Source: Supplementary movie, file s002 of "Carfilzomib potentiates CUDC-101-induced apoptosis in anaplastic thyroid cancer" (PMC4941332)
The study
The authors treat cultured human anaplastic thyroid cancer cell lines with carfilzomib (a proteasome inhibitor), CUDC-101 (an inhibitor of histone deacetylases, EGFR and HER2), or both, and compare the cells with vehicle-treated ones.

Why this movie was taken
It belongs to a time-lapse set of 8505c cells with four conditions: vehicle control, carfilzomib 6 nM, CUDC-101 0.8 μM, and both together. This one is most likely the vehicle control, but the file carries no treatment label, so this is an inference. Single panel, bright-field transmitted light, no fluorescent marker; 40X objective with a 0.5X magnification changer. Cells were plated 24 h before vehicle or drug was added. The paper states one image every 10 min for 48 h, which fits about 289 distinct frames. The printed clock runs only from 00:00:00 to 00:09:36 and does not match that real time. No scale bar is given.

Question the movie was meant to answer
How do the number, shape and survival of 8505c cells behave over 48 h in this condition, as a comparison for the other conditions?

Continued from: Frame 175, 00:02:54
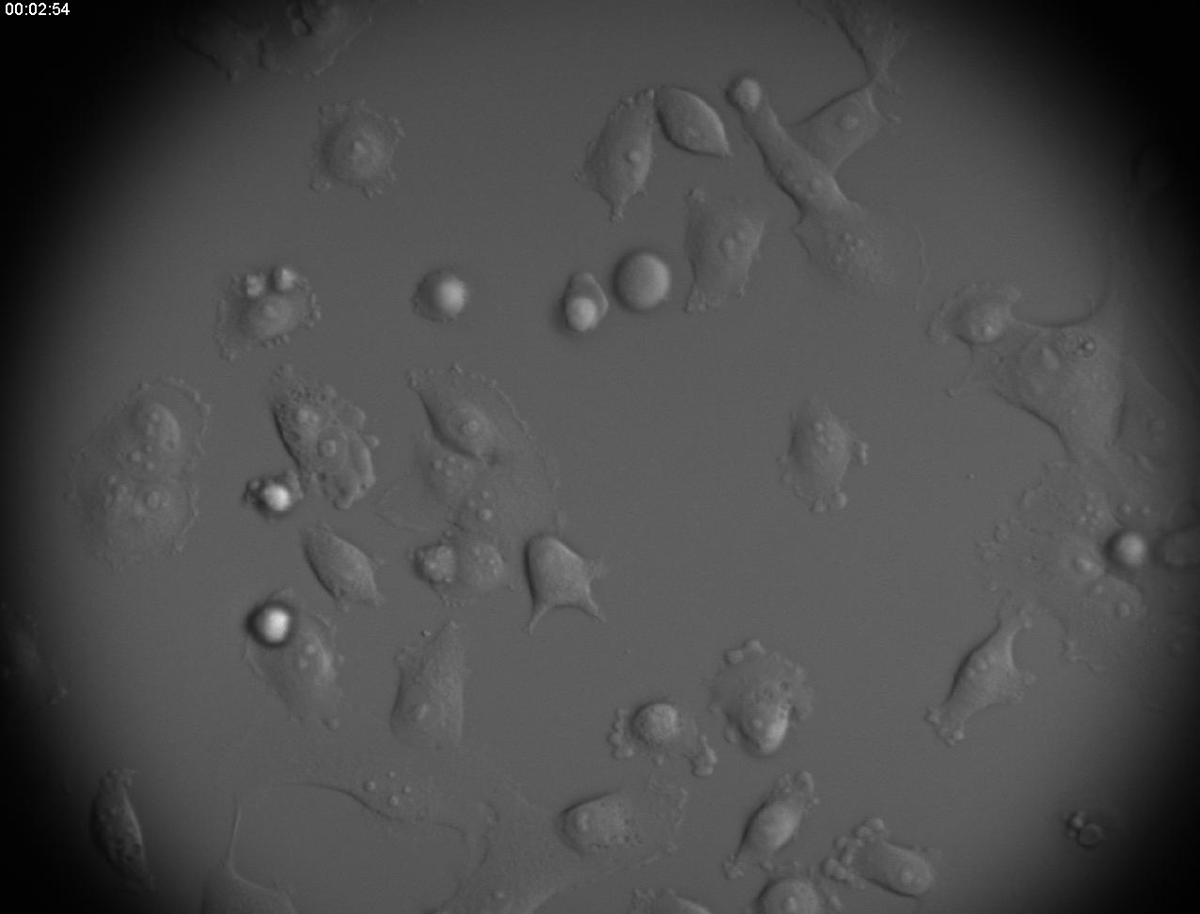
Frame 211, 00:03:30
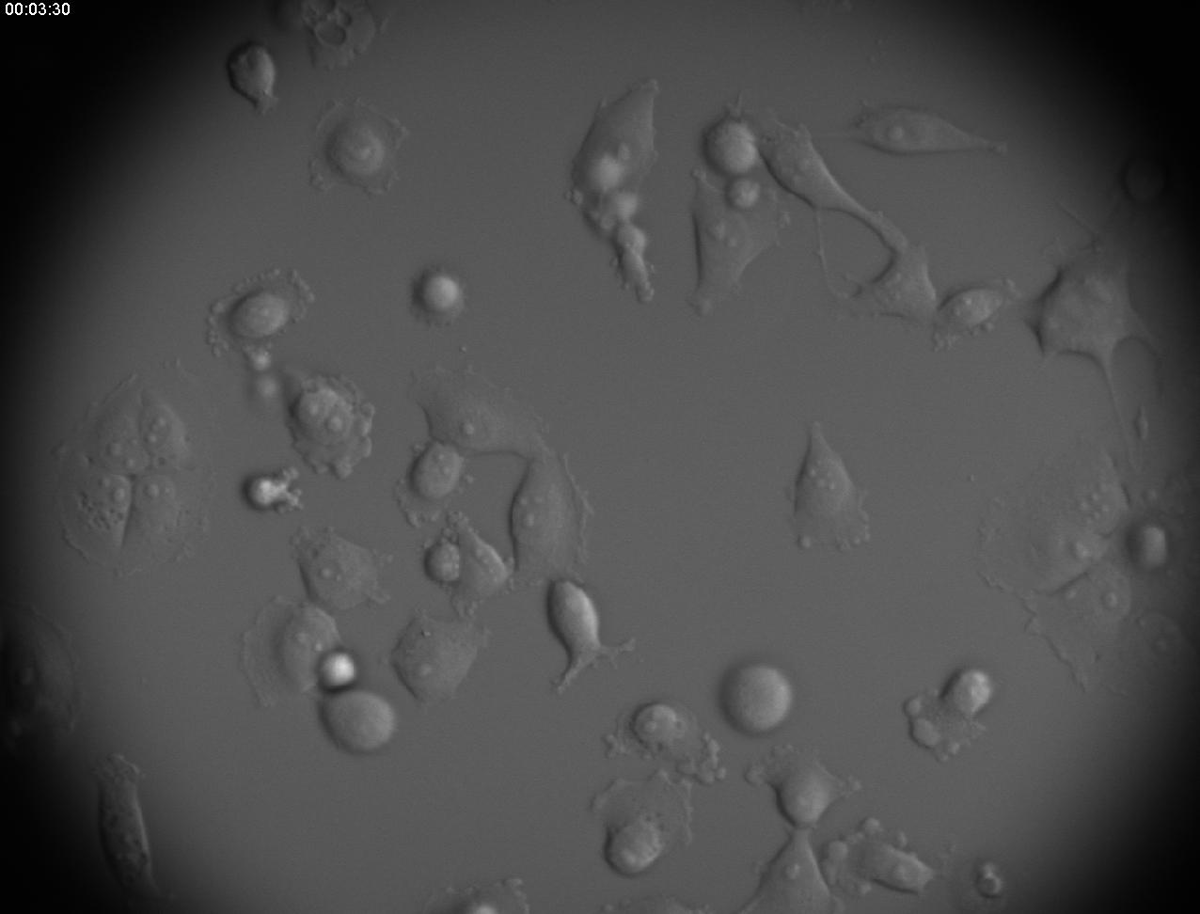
Rounding and adhesion turnover still dominate over about 180 minutes on the scaled clock, but one long-rounded cell probably cleaves. The large sphere of the upper-centre pair stays round for about two and a half hours, then is replaced by two smaller bodies that bleb and stretch into a chain beside the sphere-like teardrop cell. Its earlier divisions took well under an hour in this culture, so its mitosis was probably delayed. The upper-centre lens cell also rounds early and is still whole about 2.5 hours later, which suggests mitotic delay or weak attachment.

Two spread cells, the lower-centre ruffled one and the thin one below the left cluster, draw in and become large smooth bodies within about 30 minutes, so both may be entering mitosis. A bottom-centre cell balls up and respreads undivided. The hourglass pair beside it is not cytokinesis, because two separate cells came into contact.

In the left cluster, a cell pulls in its lamella and a gap opens in the sheet, probably as contraction outpaces adhesion. Sharp borders now divide the far-left outline into four cells, one of them rich in vacuoles, so both earlier divisions there produced separate daughters.

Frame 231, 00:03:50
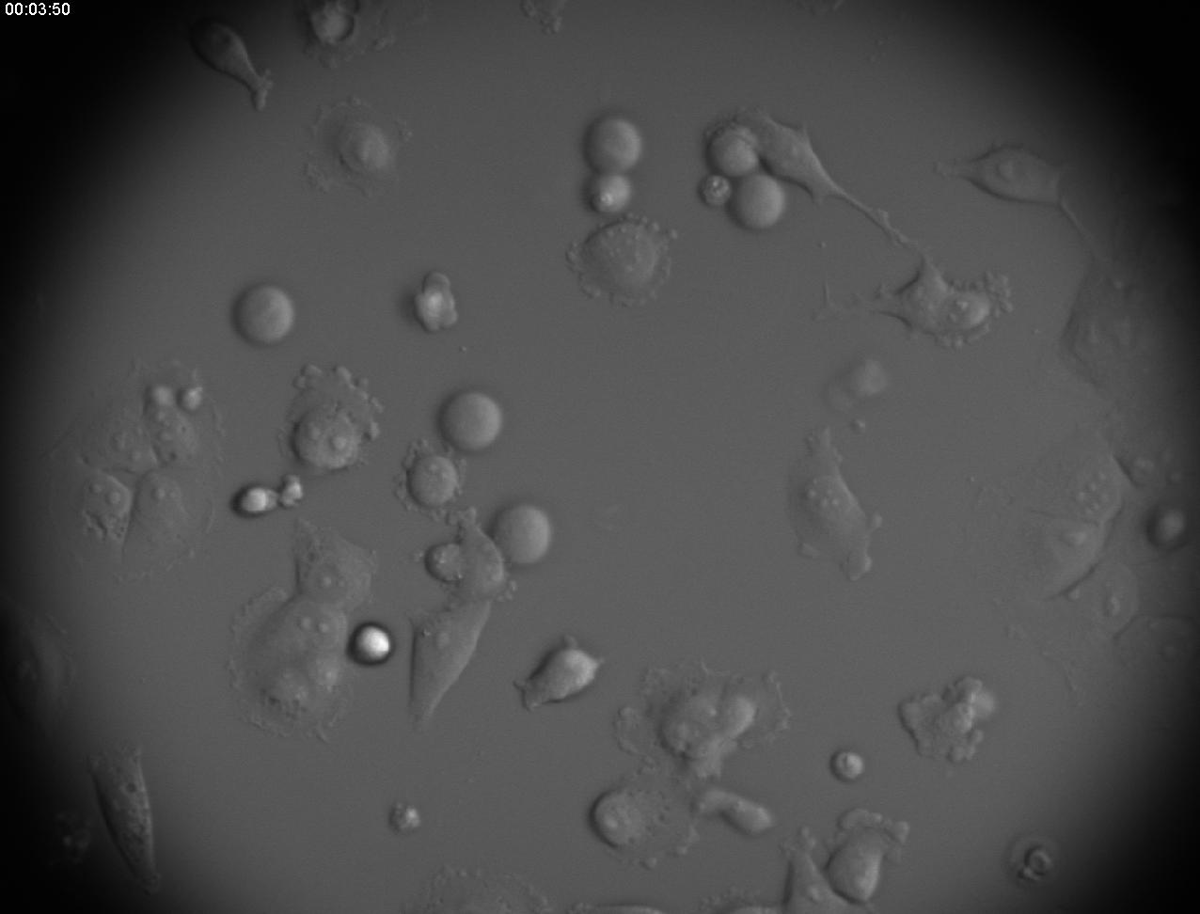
The culture returns to cell division, but mitotic exit is often violent: over about 100 minutes on the scaled clock, two suspected mitoses are borne out and several cells newly round up. The sphere below the left cluster cleaves, and within about an hour its daughters respread into overlapping, ruffled cells. The lower-centre sphere, round for about an hour, lengthens and is drawn out into a string of lobed, blebbing bodies that settle onto their neighbours, most likely daughters. The upper cell of the former hourglass pair then rounds and, about 70 minutes later, starts to stretch in the same way. High cortical myosin tension during exit could drive both.

Two flat left-cluster cells, the upper-centre triangular cell and its taller neighbour, and a ruffled upper-left cell withdraw their margins and become large, smooth spheres. Mitotic entry is probable, but none has visibly cleaved. Three have stayed round for 50 minutes or more, longer than early divisions took, so delay is likely, although detachment remains possible. The clustering may reflect partial synchrony.

The chain left by the upper-centre sphere gathers into two blebbing lobes, which flatten inside one ruffled margin. The cells survive, but no border shows whether they are separate.

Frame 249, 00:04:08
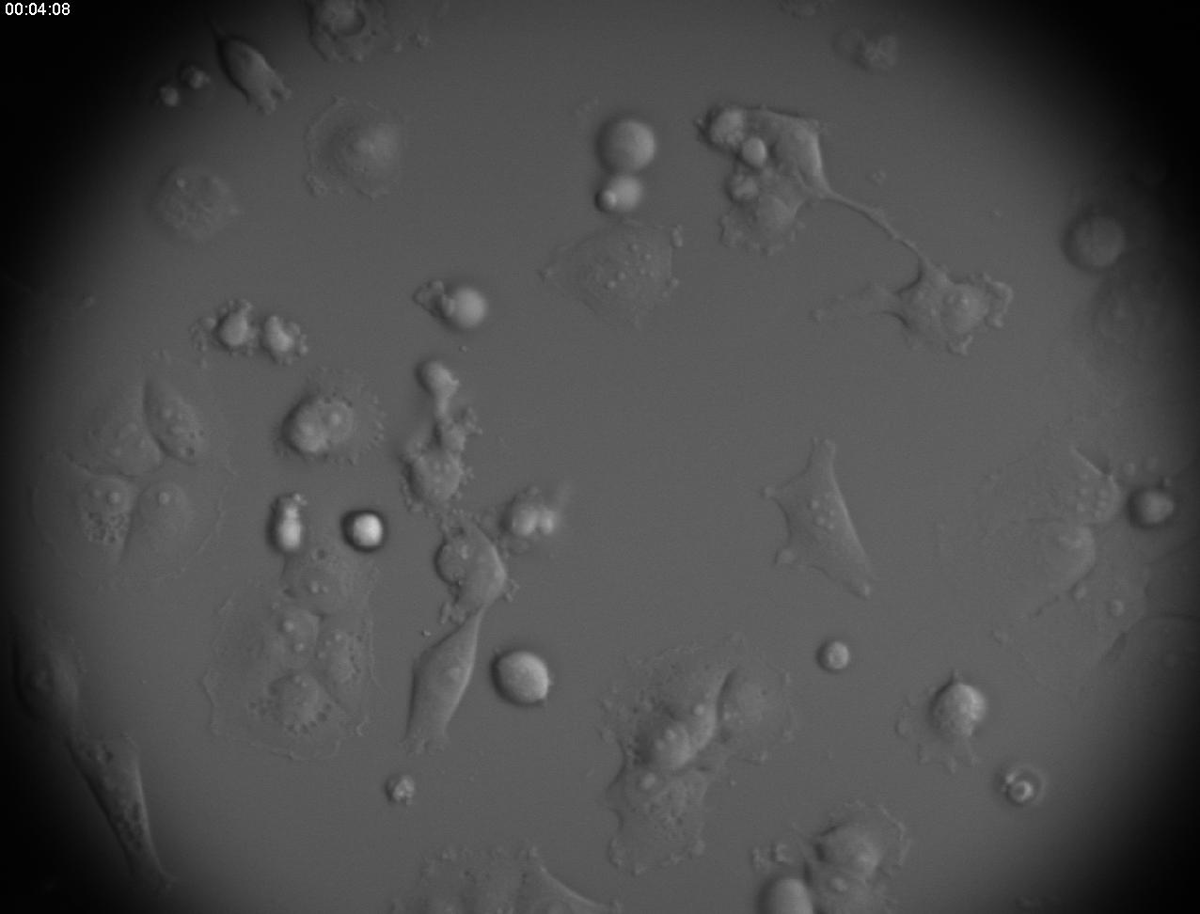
Cells held rounded now leave that state, with forceful elongation and blebbing rather than simple detachment. Over about 90 minutes on the scaled clock, the upper-left sphere stretches within 15 minutes into two bodies joined by a narrow neck. It then blebs into branched shapes and gathers into two knobbly bodies, so cleavage is likely. At the upper centre, the sphere derived from the lens cell separates into two smaller rounded bodies after about five hours, a probable late cleavage. The triangular cell's sphere beside it, round for about 100 minutes, elongates and gives way to small bodies beside a ruffled margin. The two left-cluster spheres follow, becoming a cylinder and an arc, then lobed bodies. Late mitotic exit fits their long rounding; high cortical myosin tension probably drives the blebs. Failed cytokinesis or death remains possible, because daughter survival is not yet visible.

The upper-right spindle cell balls up within about 15 minutes, and the compact lower-centre cell becomes a sphere; either may be entering mitosis. The sphere formed by the taller upper-centre cell stays whole. Below it, the ruffled outline left by the earlier division flattens, and the left-hand patch broadens, so adhesion and spreading remain intact elsewhere.

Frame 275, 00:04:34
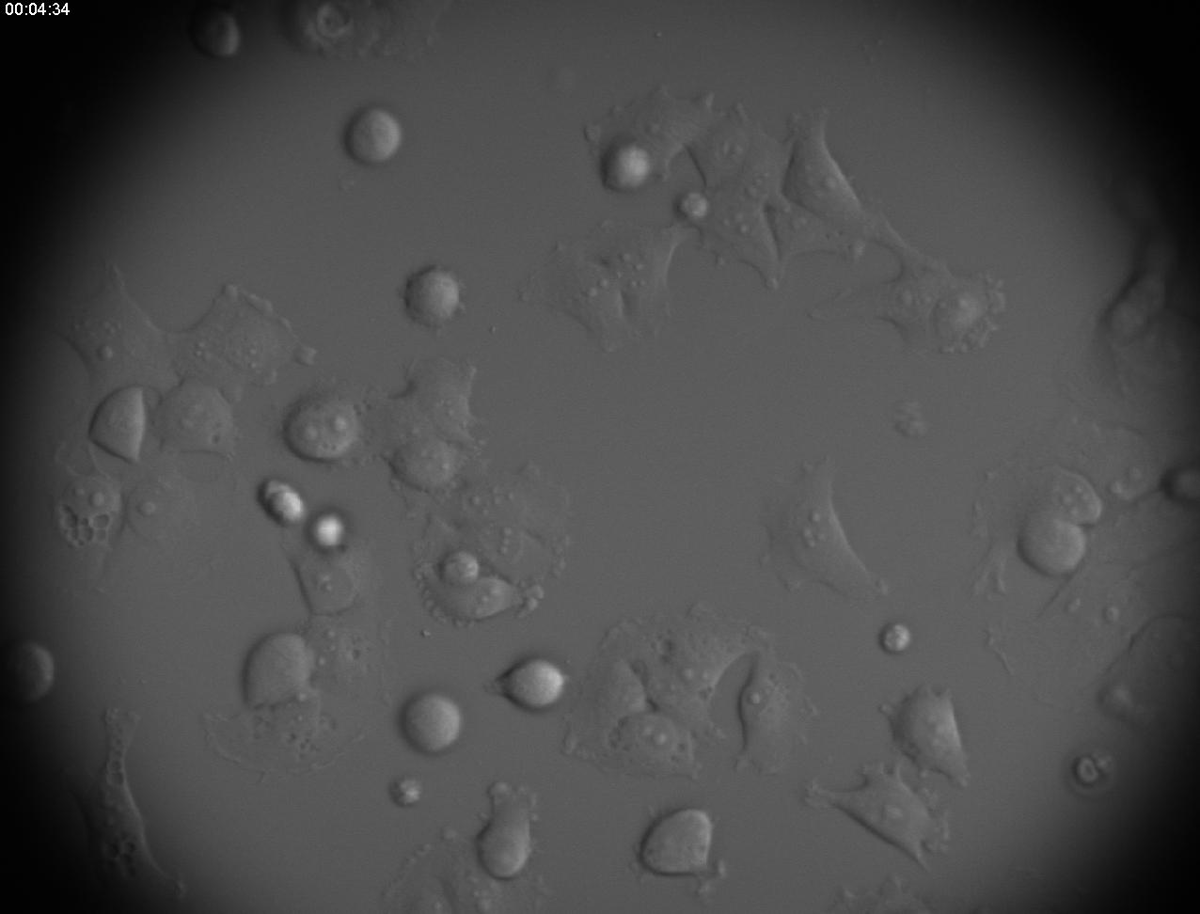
The blebbing phase proves survivable: over about 130 minutes on the scaled clock, the left cluster's lobed bodies settle into broad, ruffled cells, with one small round body still perched on them. This favours late mitotic exit over death, probably as cortical tension falls and adhesions return. The upper-left pair draws together within 20 minutes and flattens into one outline that holds two nucleolus-bearing regions but no clear border. In the upper-centre group, the long-lived sphere draws out into two bodies after more than two hours and respreads, so late cleavage is likely. In the flat outline below it, a cleft opens between two groups of nucleoli, so its daughters seem to part only hours after mitosis.

At the far right, the rounded upper-right cell becomes two adjoining bodies within about 65 minutes, probably by division, and a newly rounded neighbour stretches into a chain. The compact lower-centre sphere stays whole and gains a pointed process, making normal mitosis less likely.

Other cells round up anew: an upper-left flat cell, one in the right-hand patch and, within about 20 minutes, the spindle below the left cluster. A lower left-cluster cell thickens too. These may be entering mitosis, so the culture still appears to cycle.

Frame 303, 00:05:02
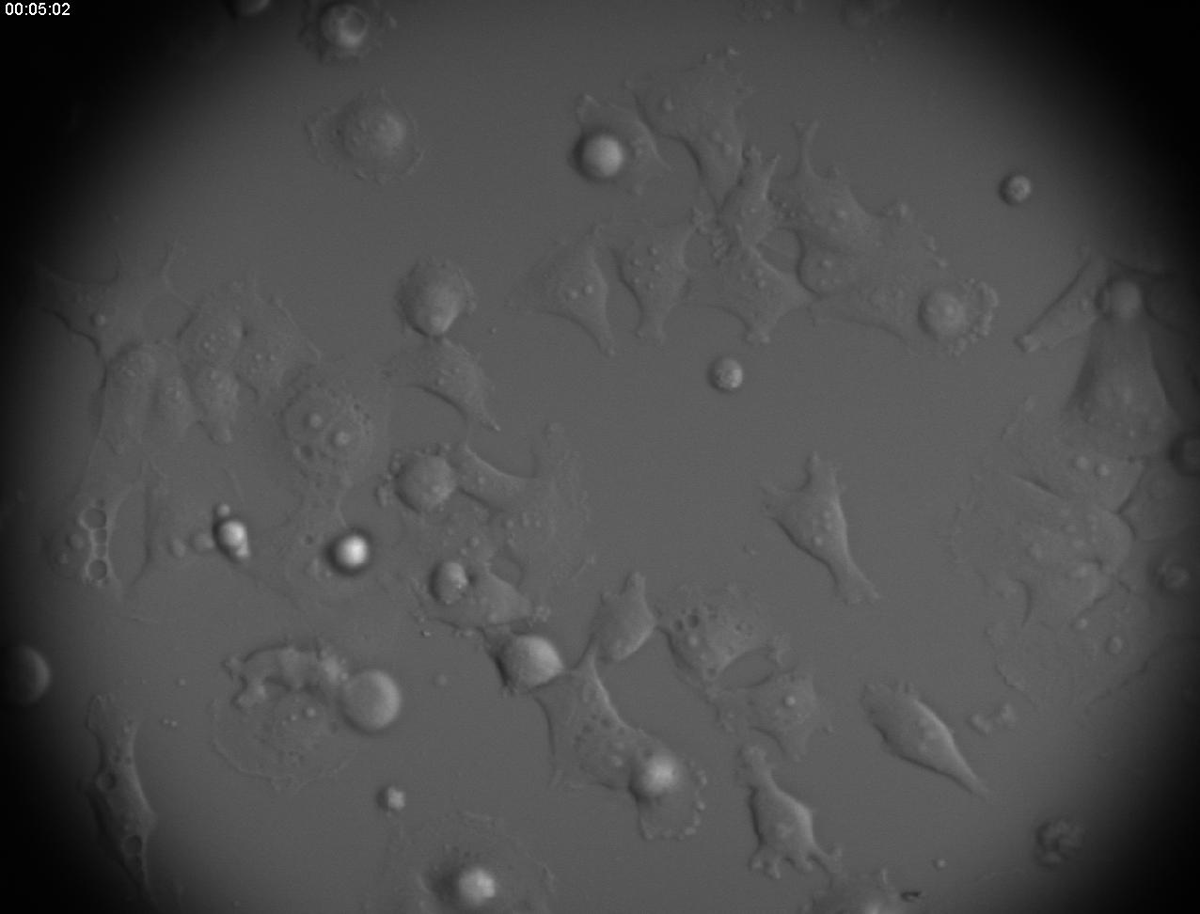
Mitotic exit resumes, and daughters born in the blebbing phase now part, so the culture is still dividing. Over about 140 minutes on the scaled clock, a flat cell in the far-left patch rounds up, splits and respreads. The bottom-centre cell also becomes a sphere and separates into two bodies; one soon pushes out ruffles against the neighbouring flat cell, while the other is lost from view. The single outlines left by earlier upper-left and upper-centre exits each resolve into two nucleated cells with a border or gap between them. Cytokinesis had therefore succeeded, or finished late.

The isolated upper-left sphere, round for about 90 minutes, cleaves into two bodies with their own ruffled margins. Within about 45 minutes these press together inside one outline with a faint seam, so close-packed daughters fit better than furrow regression, which is not excluded.

The thickened lower left-cluster cell stays spherical for about two hours, then abruptly becomes a lobed, beaded arc. This resembles the earlier blebbing exits, probably driven by cortical myosin, but cleavage is not visible. The sphere beside it remains whole, so mitotic delay or detachment is possible. The pointed lower-centre cell also stays undivided and reattaches to neighbours, further weakening a mitotic reading.

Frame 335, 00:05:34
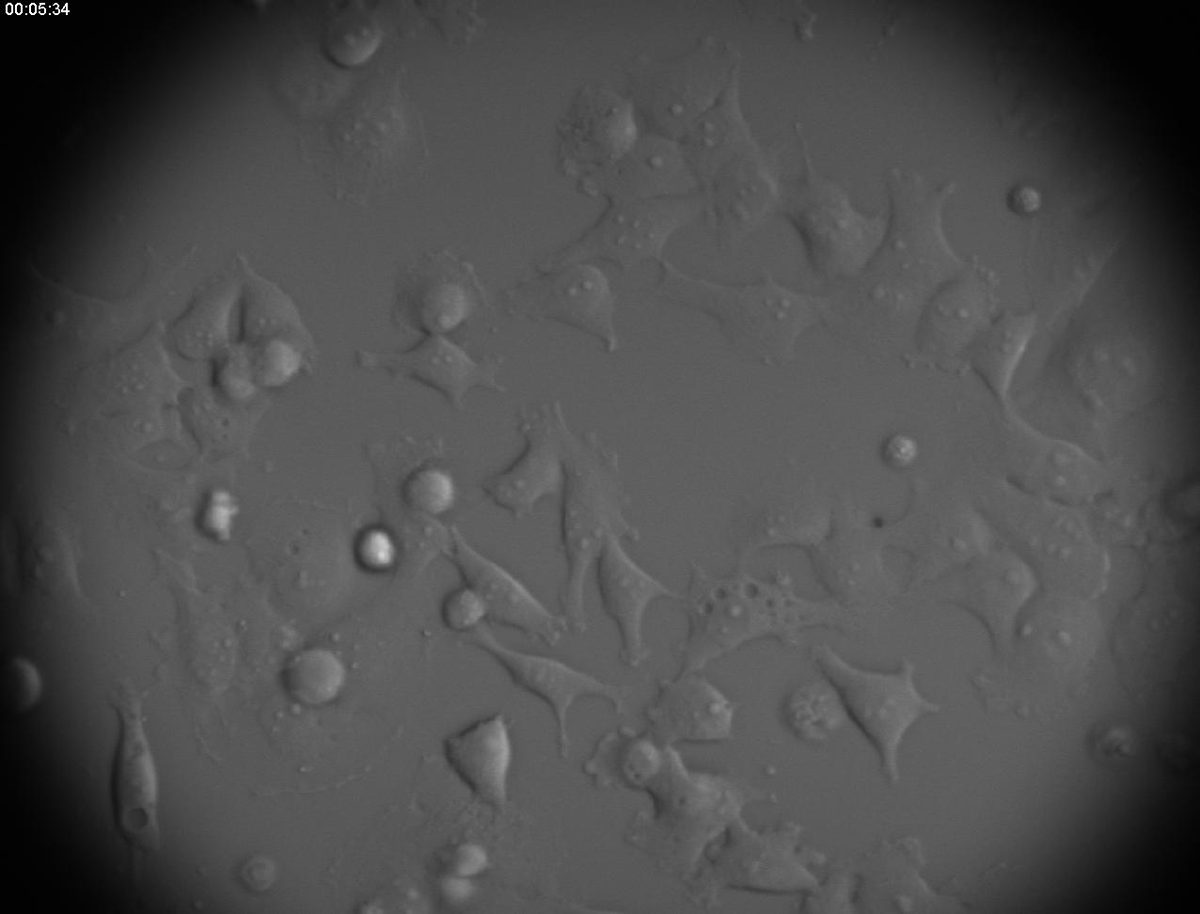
The culture is still dividing, and one very large cell now exits mitosis abnormally. The isolated spindle left of the right-hand patch rounds up within about 50 minutes on the scaled clock, becomes two-lobed about an hour later and respreads as two flat bodies, a convincing division. In the far-left patch, a broad vacuolated cell swells into a large sphere for about 85 minutes, then abruptly stretches into two lobes and blebs into several. Late exit of a large, perhaps polyploid cell fits. A multipolar division is possible too, but overlapping neighbours prevent a daughter count.

At the lower centre, two touching spheres bleb and respread into ruffled cells; cleavage is not visible. The pointed cell nearby becomes a spindle and crawls off whole, further supporting reversible detachment.

In the left cluster, the broad sheet splits into separate slender cells, probably as contraction outpaces adhesion. The beaded arc draws in and flattens from view, leaving its fate uncertain, while its spherical neighbour stays undivided, strengthening delay or detachment.

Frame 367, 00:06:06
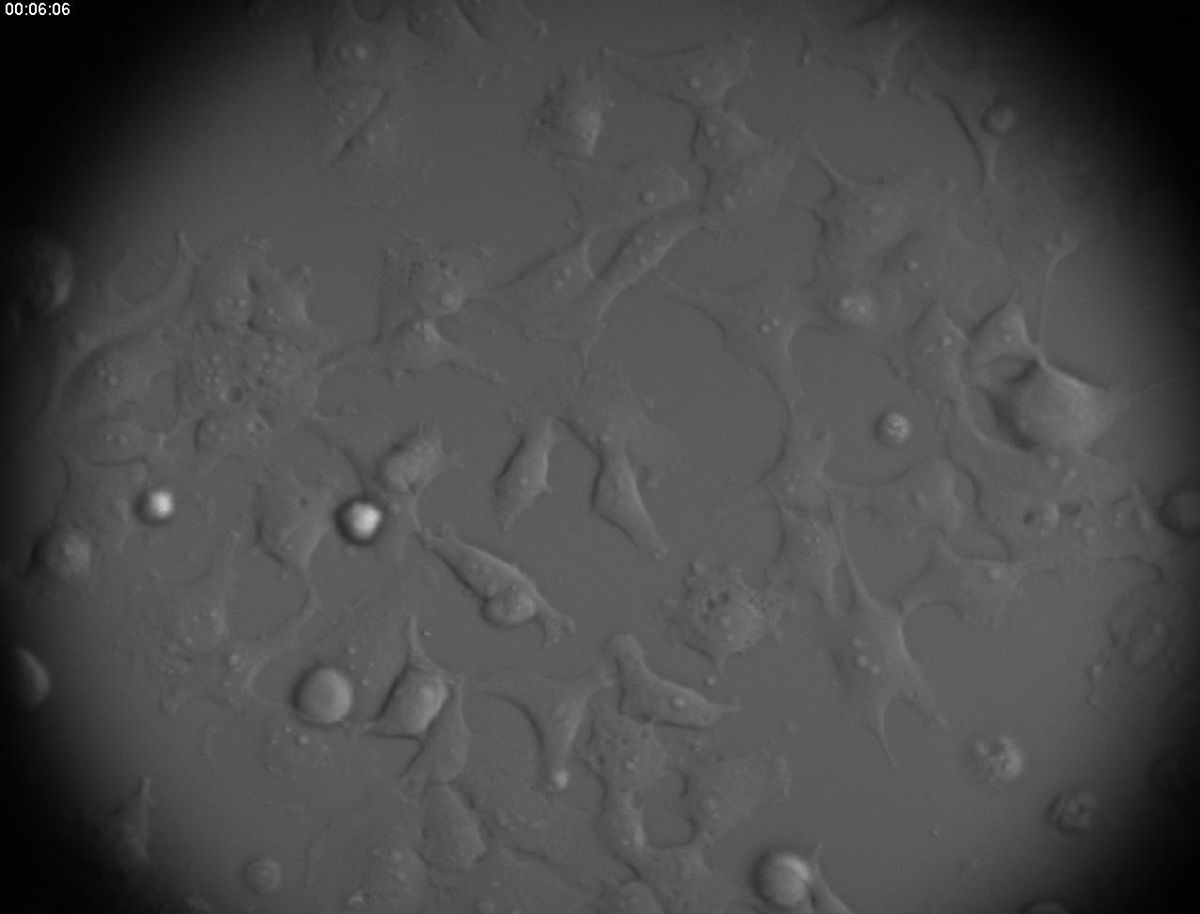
Recovery of adhesion dominates over about 160 minutes on the scaled clock, and several daughters become countable only as they flatten. The isolated upper-left outline now shows a sharp border between two groups of nucleoli, so its sphere did produce two cells. In the far-left patch, the lobed bodies merge into one broad, vacuolated outline within roughly 110 minutes, with at least two nucleolus-bearing regions; overlapping daughters or one multinucleate cell could explain this.

At the far right, a cell rounds, splits and respreads within about 50 minutes. Another right-edge cell stays round for about an hour, stretches into two bodies and flattens, a probable division. A broad flat cell nearby gathers into a thick dome with a long tail, probably through myosin contraction.

The sphere at the head of the left-cluster spindle becomes lobed and respreads without visible cleavage. The angular cell below rounds partly, moves up beside the long-lived sphere and anchors with new processes, so its rounding was motile remodelling. That sphere remains whole, again favouring delay or detachment. A bottom cell has stayed spherical for about 100 minutes without cleaving, so mitotic delay or weak attachment is possible.

